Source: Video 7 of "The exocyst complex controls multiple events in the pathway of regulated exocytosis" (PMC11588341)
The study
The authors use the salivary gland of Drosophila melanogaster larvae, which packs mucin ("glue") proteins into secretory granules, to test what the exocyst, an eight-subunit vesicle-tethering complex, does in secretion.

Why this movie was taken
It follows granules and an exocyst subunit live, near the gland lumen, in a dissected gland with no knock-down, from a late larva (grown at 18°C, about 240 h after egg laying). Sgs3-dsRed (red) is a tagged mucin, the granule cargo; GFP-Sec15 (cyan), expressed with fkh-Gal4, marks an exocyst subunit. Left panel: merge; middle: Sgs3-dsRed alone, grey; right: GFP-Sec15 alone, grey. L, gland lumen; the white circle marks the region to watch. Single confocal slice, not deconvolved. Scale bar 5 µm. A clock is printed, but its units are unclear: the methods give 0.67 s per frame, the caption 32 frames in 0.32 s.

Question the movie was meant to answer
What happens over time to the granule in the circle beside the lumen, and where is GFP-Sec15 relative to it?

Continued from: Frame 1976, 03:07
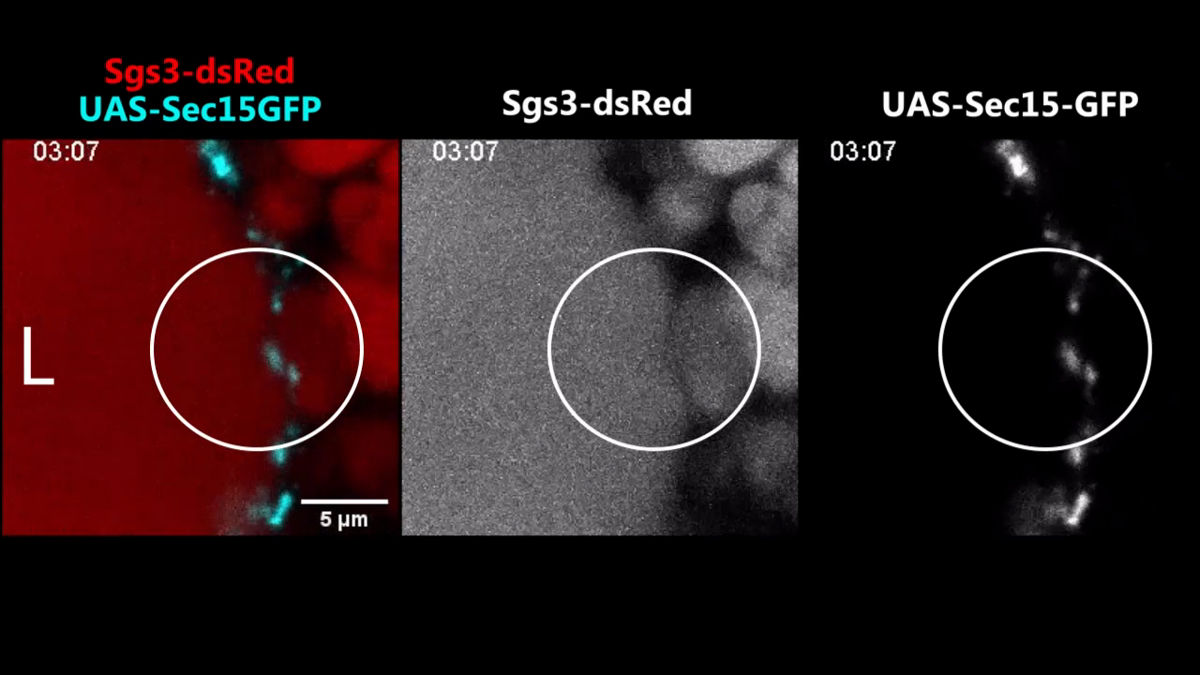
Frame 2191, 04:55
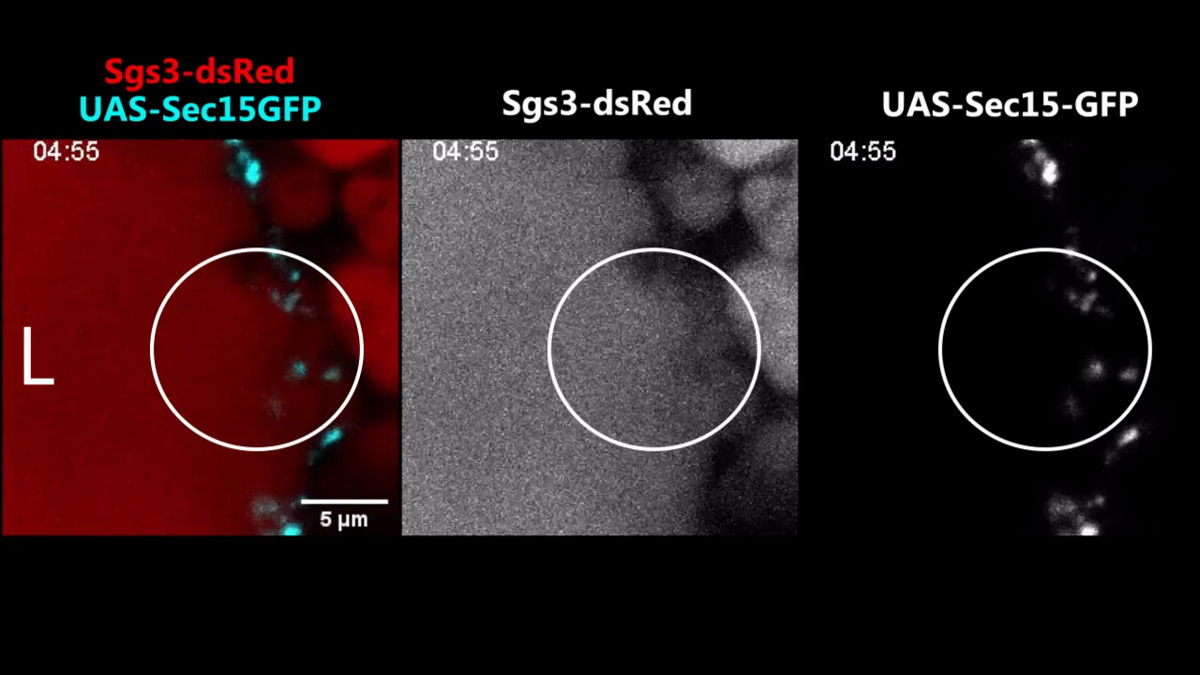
This second replay shows the same opening phase, so it adds no independent evidence, but Sec15 positions help locate the opening. From 03:07 to 04:35 the upper punctum and the waist spot stay about 3 µm apart along the dark apical boundary, which runs about 1 µm beyond the waist spot after the lower end suddenly loses mucin between 04:29 and 04:35. By 04:55 that stretch is gone, and the two groups are about 4 µm apart with mucin running between them. The granule's mouth has probably widened there, with Sec15 left on both sides, though a membrane edge leaving the slice could look similar. The deeper Sec15 spot lies in the region of the sudden loss and more than doubles in brightness afterward, so Sec15-bearing membrane may mark that opening too, or may just have tilted into view.

The apical surface also retreats unevenly. The Sec15 cluster below the granule moves about 3 µm into the cell, whereas the small granule above shifts only about 1 µm. The lower rim is therefore probably drawn back, unless the tissue is tilting. A wedge of cytoplasm appears beside the waist spot and the brightening deeper spot, consistent with infolding of Sec15-bearing membrane. No coat forms.

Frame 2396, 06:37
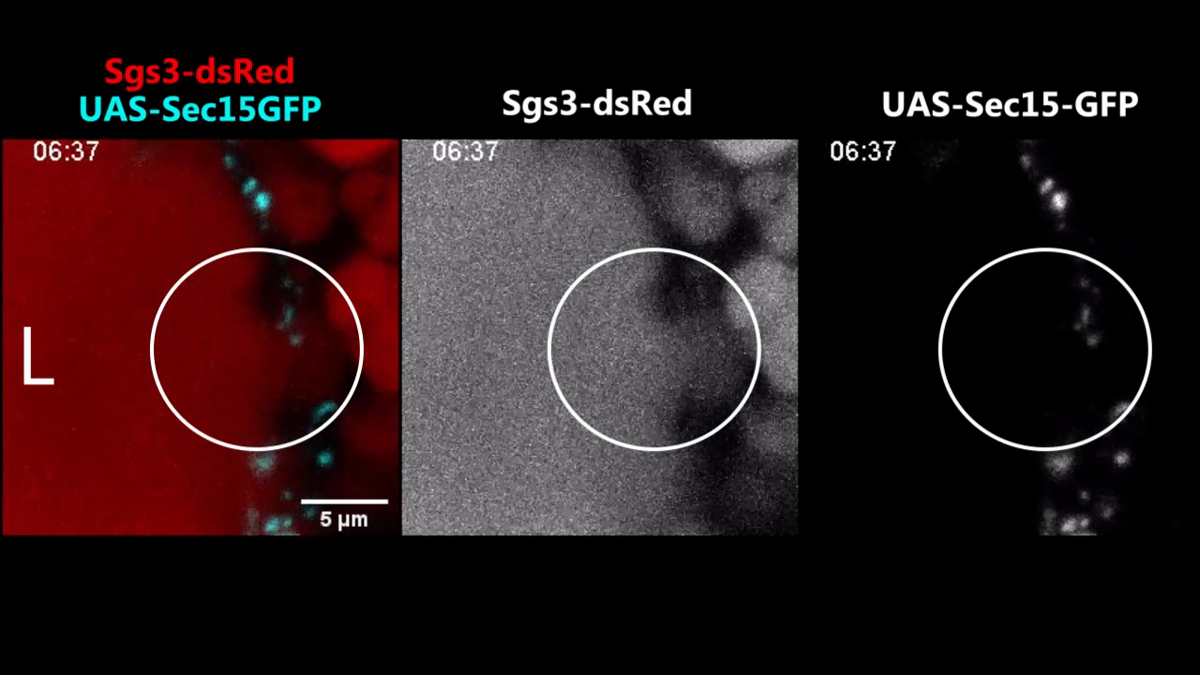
This second replay shows the same late recess, so it adds no independent evidence, but Sec15 timing suggests that its rim remodels in two steps. Until about 05:45, the upper Sec15 chain moves toward a nearly stationary deeper spot, and their separation falls from about 4.8 to 3.9 µm. The large cluster above makes most of its shift then too, so general drift probably explains much of this approach. Between 05:45 and 06:19, that cluster barely moves, yet the deeper spot slides about 1.4 µm along the lower shoulder and the gap widens to roughly 4.3 µm. Other Sec15 patches on the lower flank slide the same way, by about 0.5 to 1.5 µm, so that side of the rim probably moves as a unit.

Apical cytoplasm thickens at both shoulders, but the deep part of the mucin strip keeps a width of about 4 µm after about 05:46, and its mouth narrows by less than 1 µm. Closure is therefore not clearly continuous, and active squeezing remains unproven. Sec15-bearing membrane is probably drawn down the flank, or tilts through the slice. No Sec15 coat forms.

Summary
Larval salivary gland cells store concentrated mucin glue in large granules and release it by fusing them with the apical membrane. Only one pass is independent evidence; the later passes are replays. From 00:00 to about 02:07, the circled granule stays docked, bright and two-lobed behind a thin strip of apical cytoplasm, dimming only as sealed neighbours do, while GFP-Sec15 clusters regroup along its lumen-facing side. Between 02:08 and 02:16 both lobes lose about 30% of their mucin signal, falling below the lumen's level, and the granule rounds up and swells by about 12% in cross-section, so a pore has almost certainly opened and let in fluid. It then narrows slowly as the whole apical surface retreats, while the granules behind hardly move. Its lower end loses mucin abruptly again at 04:30 to 04:36, and its apical boundary disappears by about 04:57. By 06:37 thickened apical cytoplasm flanks a recess about 4 µm wide, open to the lumen. In other work actomyosin squeezes such granules, through pores averaging 1.6 µm at their widest, and they usually crumple without collapsing into the surface (PMC10501449), whereas an earlier study describes integration (PMC4686765). Actin and membrane are unlabelled here, so the mode is not shown.

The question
The movie answers this partly. The granule is docked at 00:00 and 00:41, almost certainly fused by 02:15, and continuous with the lumen by 04:57, remaining an open recess at 06:37. GFP-Sec15 is clear before fusion: several clusters lie between granule and lumen, with little elsewhere on the granule. It shows no burst of recruitment at fusion, persists at the contact afterward, and ends beside the opening without a visible coat. This fits tethering before fusion, but one event in an unperturbed gland cannot show that Sec15 is required. The pore is not resolved, and drift, a single slice and overexpression limit the localisation. The unclear clock prevents a firm duration.

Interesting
1. Sec15 occupies the contact for at least 130 clock units before fusion and stays afterward. In mammalian cells, tagged exocyst subunits other than Sec15 arrive about 10 s before fusion and most leave about 1 s after it (PMC6277416). In the paper's granule-to-granule fusion movie, the Sec15 punctum breaks into a faint ring and fades as the mucin drops. A later step, perhaps SNARE engagement or calcium, may limit timing, and Sec15 here may belong partly to the apical membrane. Confidence is moderate, from one granule. Imaging endogenously tagged Sec15 with a SNARE and a calcium reporter, in many granules, would test this.

2. The granule's waist persists while docked and disappears as its mucin signal drops. Because both lobes dim together, they were probably one compartment, not two pressed granules. Packed cargo may hold the shape until hydration loosens it. Confidence in the change is high, in the cause low. Volume imaging with a membrane marker and a lumen dye would test it.

3. One Sec15 patch splits, leaving a small spot on the granule while the rest follows the apical strip. Sec15 may form granule-engaged and apical pools that exchange slowly. Confidence is low to moderate, because tilting membrane could mimic it. Photobleaching or photoconversion, with a second exocyst subunit and fast 3D imaging, would test it.

4. The second abrupt mucin loss resembles the first in speed, in a patch of about 5 by 3 µm that holds a faint Sec15 spot. Another granule may have opened there, directly or through the first. Confidence is low, from one slice; fast 3D imaging with a lumen dye would decide.

